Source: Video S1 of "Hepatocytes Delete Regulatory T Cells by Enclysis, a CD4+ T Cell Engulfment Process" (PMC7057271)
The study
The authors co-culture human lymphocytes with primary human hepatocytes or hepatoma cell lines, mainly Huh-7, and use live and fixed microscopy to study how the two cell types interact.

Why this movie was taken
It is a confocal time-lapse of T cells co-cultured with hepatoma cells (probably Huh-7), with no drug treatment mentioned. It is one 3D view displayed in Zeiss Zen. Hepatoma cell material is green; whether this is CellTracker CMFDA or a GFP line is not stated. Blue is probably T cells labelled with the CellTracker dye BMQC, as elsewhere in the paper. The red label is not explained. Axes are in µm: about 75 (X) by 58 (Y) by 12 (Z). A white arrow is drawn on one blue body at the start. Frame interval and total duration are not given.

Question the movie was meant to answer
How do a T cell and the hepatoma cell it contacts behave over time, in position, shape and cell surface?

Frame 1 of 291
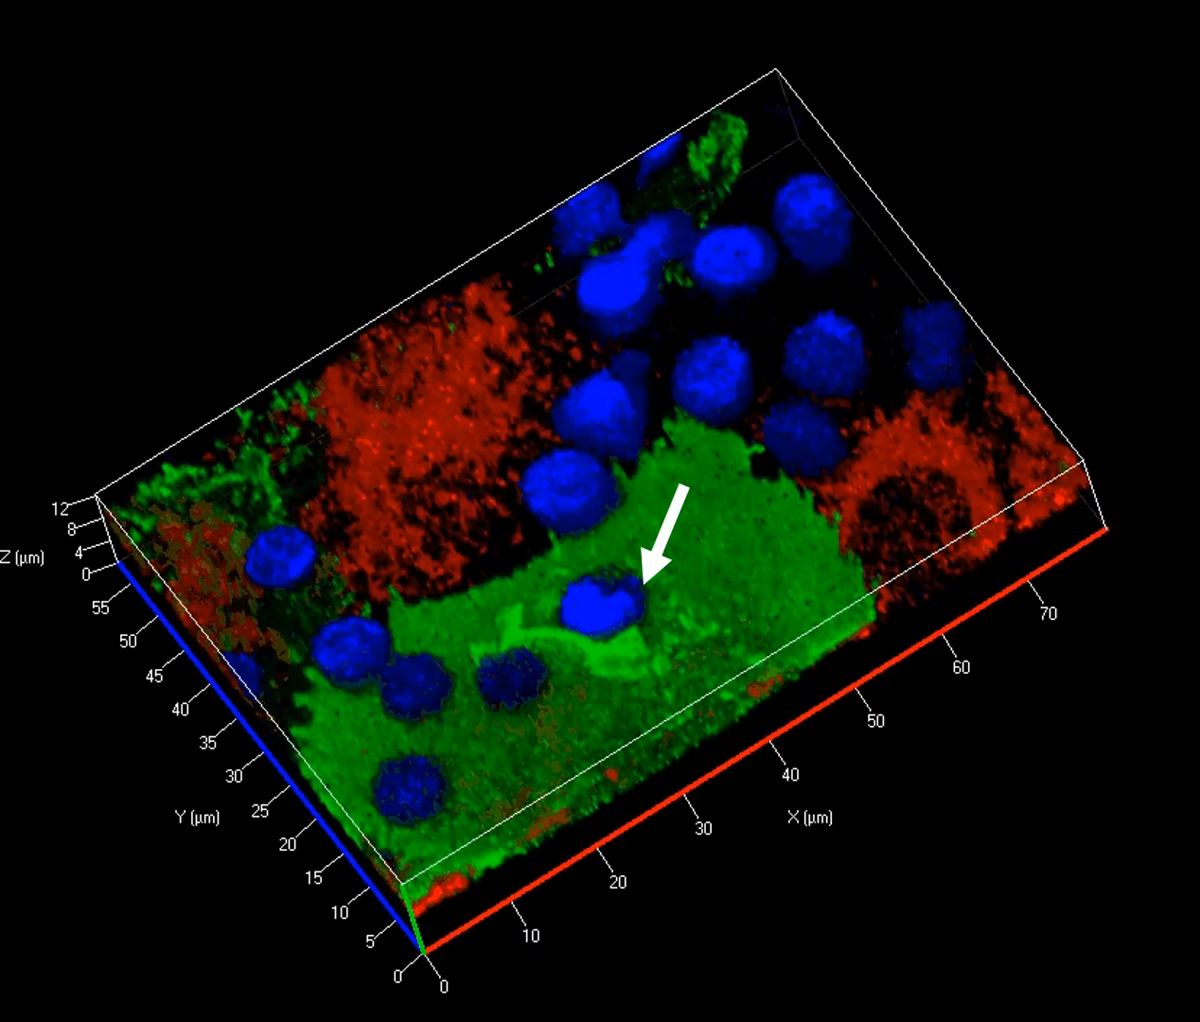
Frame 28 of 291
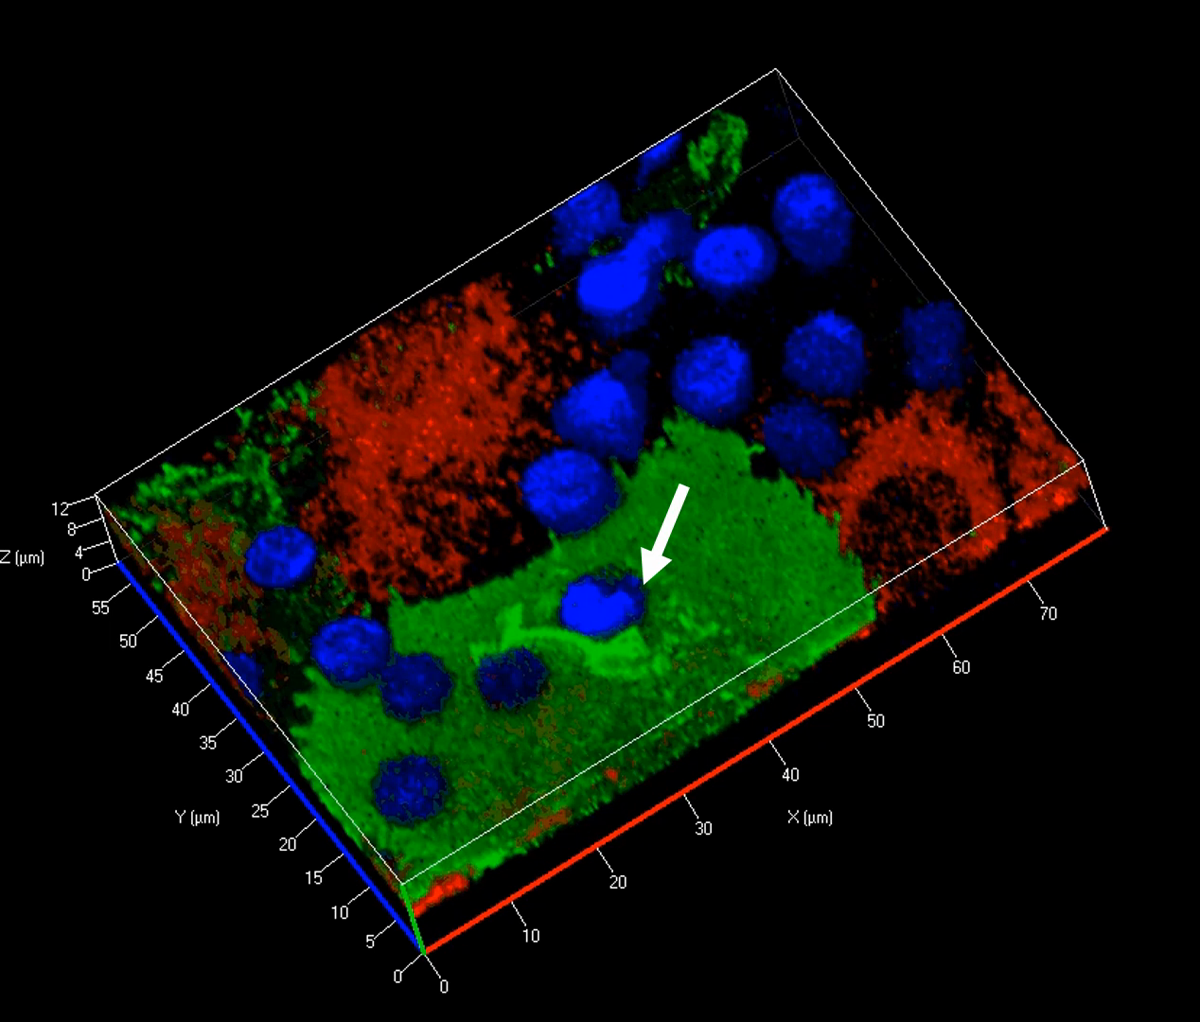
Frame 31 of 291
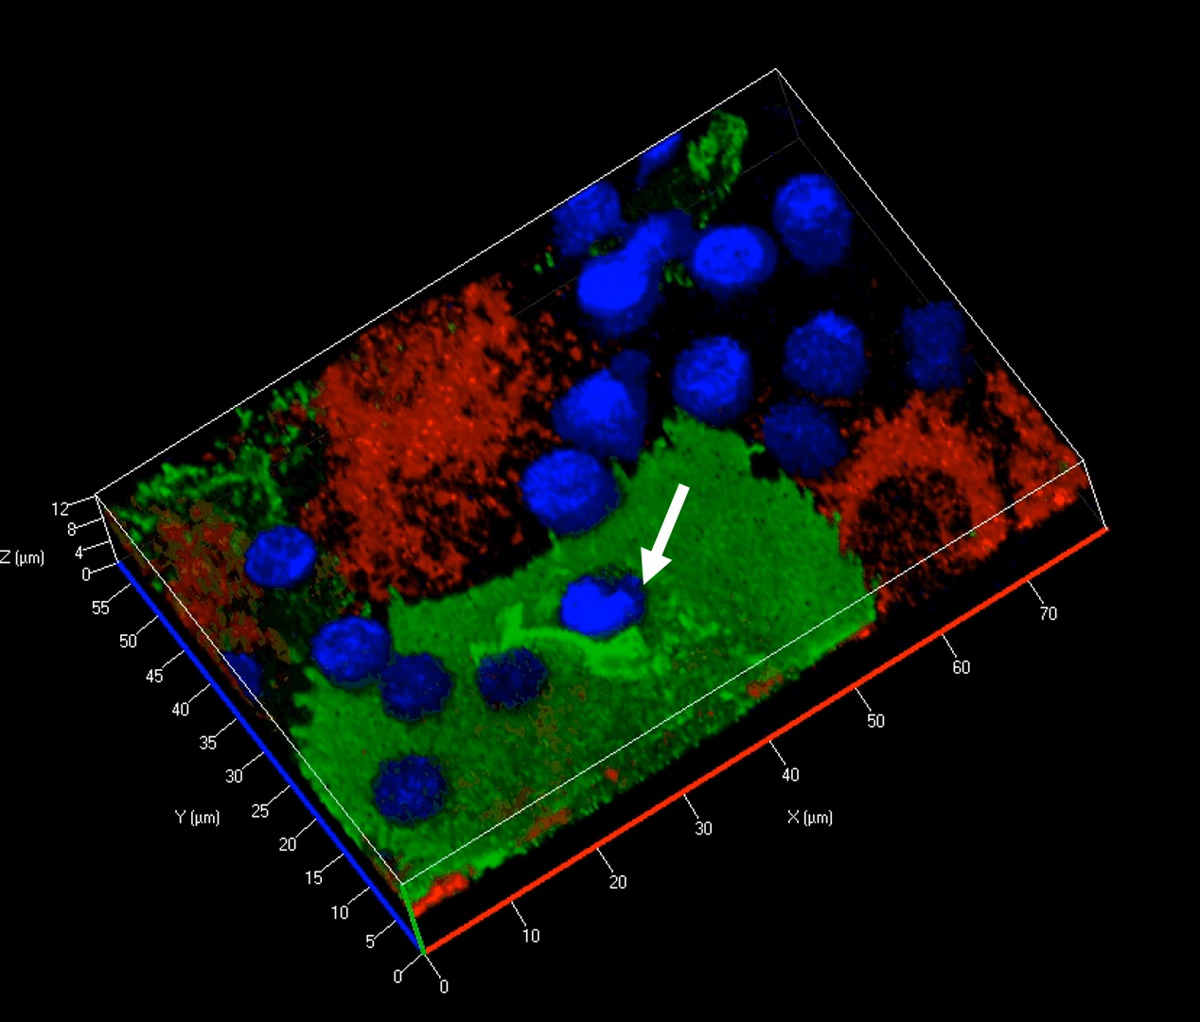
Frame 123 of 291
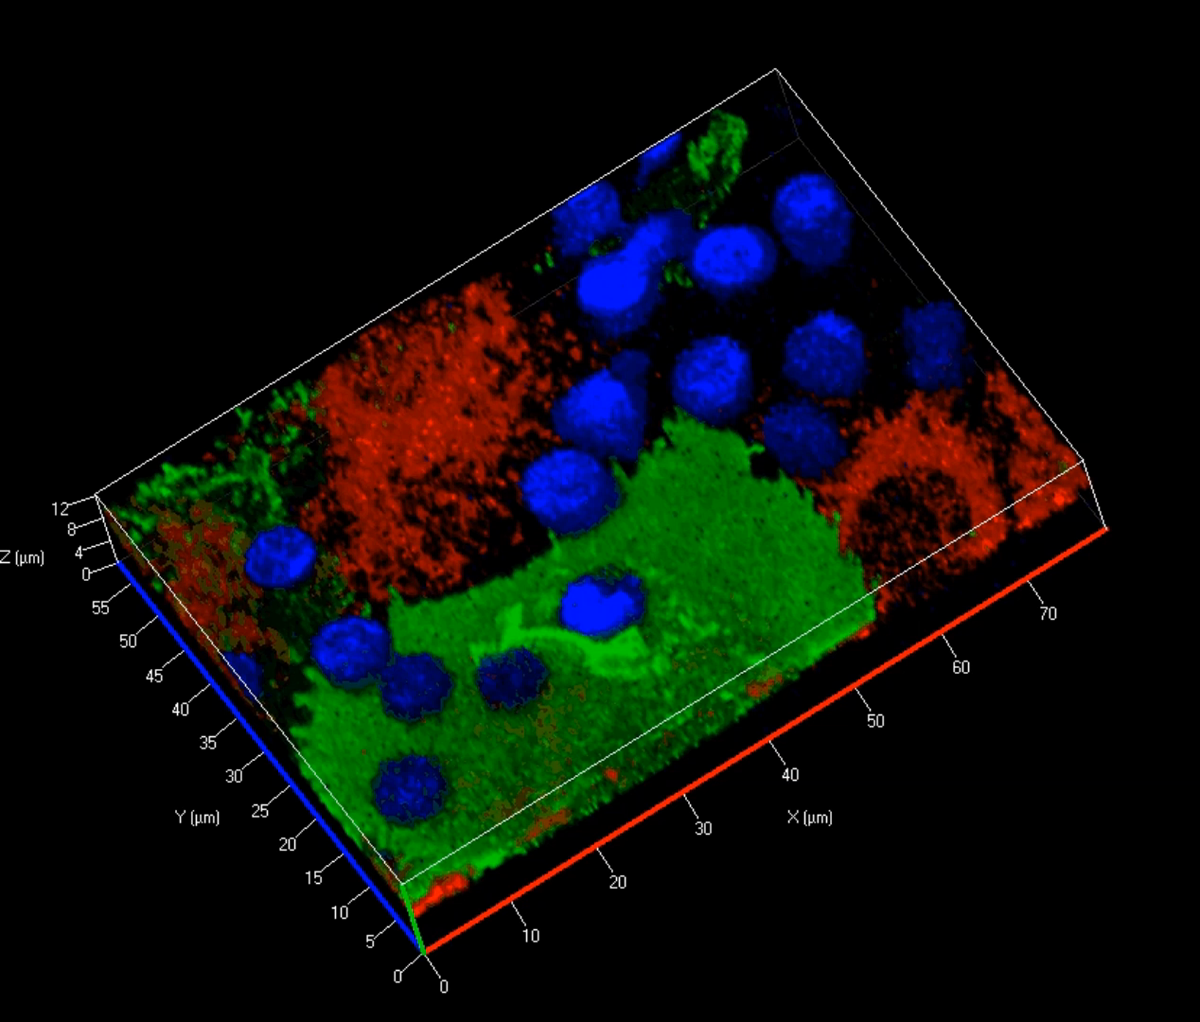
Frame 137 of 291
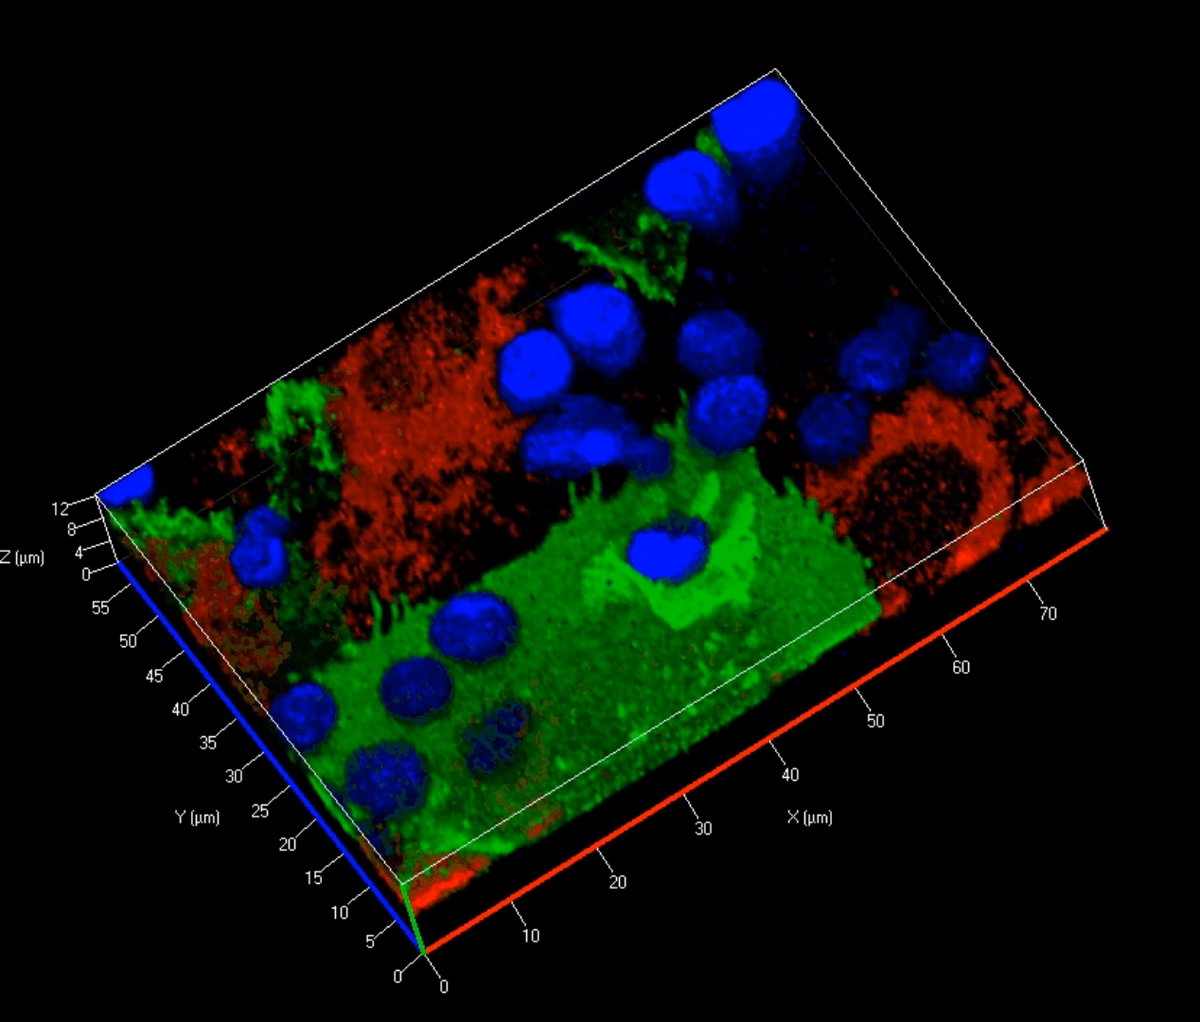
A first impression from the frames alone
The T cell makes an out-and-back trip, turning inward only once it is ringed. Seen: the T cell travels roughly 10-12 µm from its start by 155-165. It then reverses through 167 and 176 and settles only about 4-5 µm from where it began (estimated from the drawn axes). The reversal follows the first fully closed ring at 165. Known: material held at a cell surface can be carried inward by retrograde actin flow. Inference: the first leg may be the T cell's own crawling and the return leg host-driven transport to the thick body where it is buried. Notes describe the separate moves but not this round trip or the possible change of driver.

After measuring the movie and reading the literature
T cell wanders out, then back, during engulfment
In the one filmed event, while a liver cancer cell wrapped itself around a T cell, the T cell moved about 13 µm across it, came back about 10 µm and stopped where it was buried, but images ten minutes apart cannot say which cell did the moving.

The tests that would name the driver (beads, cell-specific inhibition, round trips counted in unringed T cells) could not be run. What follows is one event.

During enclysis, a hepatoma cell swallows a living CD4 T cell. The first reader saw the T cell travel out towards the host's edge and return once ringed, and suggested a change of driver from T cell to host.

The path is real in 1 of 1 trackable event. The film contains 11 volumes, about ten minutes apart. The T cell's centre moves 8.6 and then 4.0 µm outward, shifts sideways for about 20 minutes, reaches 13.2 µm from its start, then returns by 5.7 and 4.7 µm and nearly halts 3.7 µm from its starting place. The published cross-section of the same event shows the same motion in X. Drift is small. The host's margin is stationary on the outward leg and remains extended during the return, so neither explains it.

The link to the ring is weaker. Rectified crops show an arc, a cup, a loose surround and, at about 49 minutes, the first tight collar; the return occupies the next two intervals. But outward progress had stopped by 30 minutes, before that collar. In Video S3, one earlier volume suggests the unringed cell moved roughly 6 µm the other way beforehand. "Only once ringed" is too strong. Ring closure is judged by eye; my automatic score failed on an obvious ring.

Who drives is untested. One neighbouring T cell about 9 µm away hardly moved while the ringed cell went 10 µm inward, arguing against a flow carrying everything, although that neighbour may not have been attached. The collar travels with the T cell, and motion nearly ceases at the thick region. This suits a local host pull. It suits almost equally a crawling T cell bringing its collar along: its steps are within those of other T cells, and the return is no faster than the trip out. A random walk with the same steps does this in 0.6% of runs, but that test was chosen afterwards and does not separate drivers.

Repetition is 0 of 1 independent event. Videos S2-S4 are the same event and S5 is a z-stack. In S6 the captured cell enters the viewed plane from elsewhere, then moves about 9 µm with its changing host.

The paper describes lamellipodial engulfment and its reduction by actin and myosin II inhibitors; I found no track or reversal in the parts examined. Retrograde transport of surface-bound cargo is known (abstract openings). The round trip is a genuine, undescribed detail; the change of driver is inference.

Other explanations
1. The T cell crawled both ways and the ring followed it; turn and ring coincide by chance (about 40%). For: steps are ordinary for T cells here and there is inward motion before the ring. Against: it nearly stops after the return, and the collar is tight throughout it. Not excluded.
2. The host as a whole moved or retracted, carrying the cell (about 5%). Against: the margin stayed out during the return and drift was small. For: in S6 a captured cell does move about 9 µm over four volumes after entering, with its host changing shape (14.2 px/µm).
3. Sheet-wide retrograde flow of the whole upper surface carried it (about 3%). Against: the one neighbour about 9 µm away barely moved. Weakened by not knowing that it was bound to the surface.
4. Identity swap or projection error (about 2%). Against: a notched bright cell with its own membrane flap is followable at each of the early volumes, and S2 gives the same X path.

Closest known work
Nearest opened: PMC7057271 itself; same movie, reports engulfment and its actomyosin dependence, not the path. What is left as new is only the described path of one T cell.
PMC7247839 and PMC8089374 (passages opened): reviews of enclysis by the same group; describe ruffles, blebs and lamellipodia or adhesion; no trajectory in the passages read.
Abstract openings only, papers not opened: PMC2518865, virus particles bound to HeLa cells show directed retrograde transport along actin-rich protrusions (same proposed inward transport, but nanoscale passive cargo); PMC2535565, retrograde actin flow zones in lamellipodium and lamellum; PMC6032007, receptor-driven filopodia in target capture; PMC9632905, steps of engulfment of cells by senescent tumour cells; PMC5321563, lymphocytes enter and crawl inside liver endothelial cells, which supports rival 1.

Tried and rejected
Automated ring coverage failed its positive control. Automatic linking of other T cells gave only a rough range of steps, since identities are ambiguous at 10-minute gaps, so the reader's own refutation test (are round trips as common in uncaptured T cells?) could not be done. Far-margin measurements were unstable because blue cells cut the mask, so only the right margin is used. Late centroids (frames 191 onward) rejected: only a patch of blue shows through the membrane. Whole-cell drift and margin retraction rejected as the cause of the return.

